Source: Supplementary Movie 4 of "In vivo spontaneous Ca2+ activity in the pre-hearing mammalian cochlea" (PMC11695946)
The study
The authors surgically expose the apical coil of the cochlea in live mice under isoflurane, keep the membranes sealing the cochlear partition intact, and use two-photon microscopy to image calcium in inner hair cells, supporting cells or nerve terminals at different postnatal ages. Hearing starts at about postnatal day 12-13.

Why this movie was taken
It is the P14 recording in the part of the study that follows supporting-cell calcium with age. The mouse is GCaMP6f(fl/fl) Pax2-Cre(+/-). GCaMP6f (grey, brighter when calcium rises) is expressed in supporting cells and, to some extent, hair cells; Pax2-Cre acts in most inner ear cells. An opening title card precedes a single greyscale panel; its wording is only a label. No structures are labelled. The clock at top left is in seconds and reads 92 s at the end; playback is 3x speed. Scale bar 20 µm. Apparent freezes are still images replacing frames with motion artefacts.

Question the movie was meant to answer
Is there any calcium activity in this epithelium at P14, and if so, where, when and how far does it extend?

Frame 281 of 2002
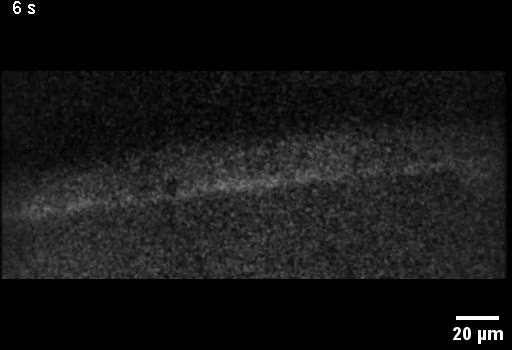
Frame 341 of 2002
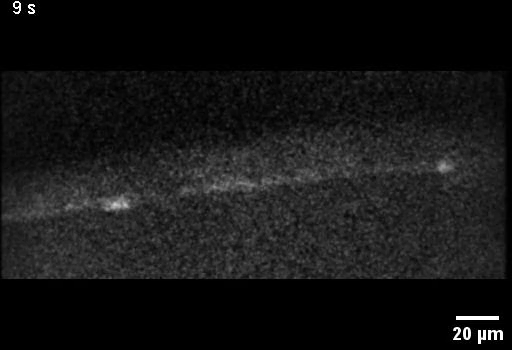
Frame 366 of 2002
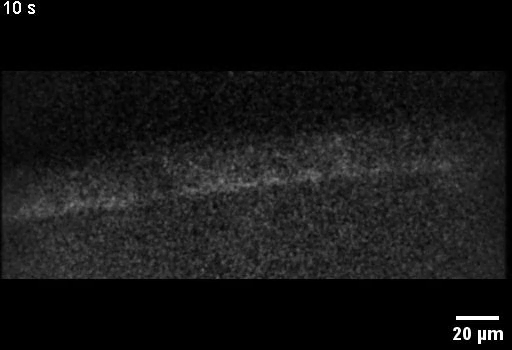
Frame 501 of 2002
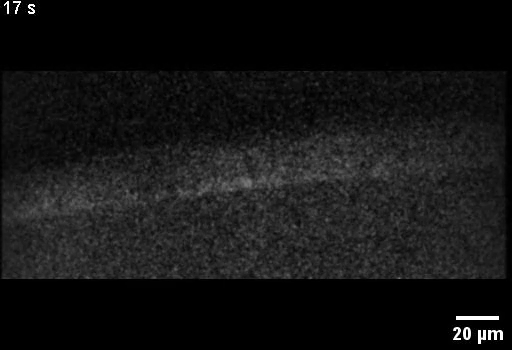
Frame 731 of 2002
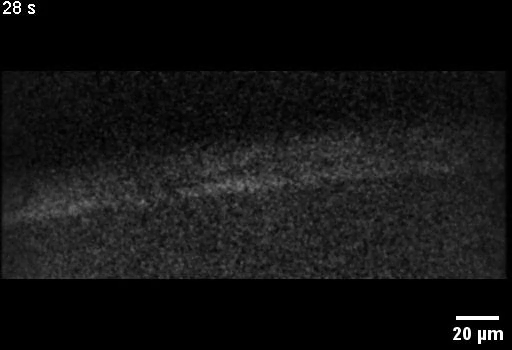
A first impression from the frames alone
Slow, weakening wave-like rise in tissue beside the strip after hearing onset. Seen: a broad, soft-edged brightening appears beside the edge by 6 s. In my frame-by-frame notes its peak moves inward about 60 µm by about 20 s at 4-5 µm/s, falling from almost half to under a fifth above rest. The contact sheets show the onset faintly and the later course hardly at all, so the late track depends on averaged measurements. The background describes no second signalling compartment at P14, and the legend's single-cell signals do not describe this. Inference: supporting cells at another depth still pass a slow wave that loses strength. The carrier, cell type and side (modiolar or outer) are unknown.

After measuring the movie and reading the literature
A slow calcium wave after hearing onset
In one recording from a live mouse just old enough to hear, one faint, fading brightening that looks like a calcium wave crept about 65 micrometres along the tissue beside the active cell strip at 4-5 micrometres per second, although the study says signals in this movie stay confined to single cells.

At hearing onset the calcium waves of cochlear supporting cells are thought to stop. The source paper cites this movie to say that P14 transients stay within single cells. One event in it does not fit. It is 1 event in 1 P14 movie from 1 mouse, and no second P14 recording, calcium-insensitive channel or drug test exists here to check it.

Between 1 and 5 s a few bright strip cells flash near the right field edge. From 6 s a softer brightening lies just below the strip's sharp edge and then moves inward as a diffuse patch. Its peak goes from x=481 to x=342 by 22-24 s, about 65 um at 4-5 um/s, and near the edge it falls from 0.54 to 0.15 dF/F. The first reader's description holds for this part.

Drift is opposite and much slower. Odd and even raw frames agree, and so does a band farther from the edge. A line detector scores it above 40 shuffles, above the reverse direction and above everything after 26 s. Regressing out the bright strip hardly changes the score (0.142 to 0.131; far band 0.121 to 0.120), so it is not in-plane bleed.

Some results weaken the picture. The peak dwells at two places and a three-step path fits slightly better than a line; the late speed alone is loosely set; the far band does not weaken steadily. A stepwise relay, or less likely a chance order of local transients, remains possible. A later ordered sequence in the strip, which I first thought a second spread, failed its test (p=0.158). The three other movies show no comparable sustained track, but they are P4 and P8.

The best reading is one intercellular calcium wave in supporting cells. The movement is seen; calcium, cell type, side, depth, link to the strip flashes and trigger are inferred or unknown. Injury is a serious candidate trigger: the local duration of 4-10 s is nearer the paper's broken-seal and explant waves than its intact ones.

The paper does not describe or show this wave, though Fig. 4e and Supplementary Fig. 1e have P14 points just above zero, so rare waves may have been counted. Waves after hearing onset are known in explants; the nearest are the damage-type waves of Sirko et al., 6.5 um/s over about 100 um. What is new is one example in a living animal, in the movie cited for confinement.

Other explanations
1) Drift, tilt or refocus, about 5%: drift is slow and opposite; the band above the strip has no track (0.040). The deep band has a weak one at the same time and direction (0.065), which fits blurred light.
2) Drifting fluorescent body, about 7%: weakening and broadening near the edge speak against it, but only a second channel excludes it.
3) Three or so independent local transients that happen to fall in order, about 12%: the dwells and the three-step fit favour it; the score above all 40 shuffles and the ordered half-rises (r=-0.96) speak against it. The shuffles keep 15-px blocks and do not fully model multi-cell events.
4) Out-of-focus light from a wave in the strip at another depth: not excluded; it would still be an intercellular wave. In-plane bleed is excluded by regression.
5) Injury or surgery as trigger (cause, not existence), about 40-50%: breaking the seal enlarges and prolongs P7-P9 waves. The local duration here, 4-10 s, is longer than the intact 2.24 s average and nearer the broken-seal and explant values.

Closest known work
Nearest: PMC6312409 (Sirko et al., opened as keyword passages), hearing mice aged P15-90, opened cochlea ex vivo, dye. Fast damage-type, P2-sensitive waves: 6.5 +/- 3.4 um/s, about 100 um. Slow connexin-dependent waves: 2.49 +/- 0.66 um/s in inner sulcus, 1-1.4 um/s in Deiters' cells, no loss of amplitude. Same: intercellular waves after hearing onset, of similar speed and reach. What is left as new: one example in a live mouse at P14, in a preparation described as sealed, in a movie cited for confinement.
PMC11790025 (opened passages): mature explants quiescent, with some Deiters' activity; waves return after noise.
PMC10313773: neonatal explants, 0.3 and about 8 um/s responses.
PMC10952729: says mature inner sulcus no longer makes spontaneous waves.
PMC7618385: same in vivo preparation, waves at P7-P9.
PMC13402436: fast 'lightning' before ear canal opening; waves vanish after it.

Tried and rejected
A second spread along the strip at 81-90 s (which my first draft gave as 3.8 um/s) is withdrawn: that fit left out a flash at x=470; with all 5 sites r=-0.61, permutation p=0.158. Extension to x about 265 rejected (fixed structure). A dim rise at x about 165, 62-75 s, does not move. Registration by phase correlation failed on a software option. P4 thresholding gave many false detections from focus drift; the line search there was cut off and redone with shuffles.

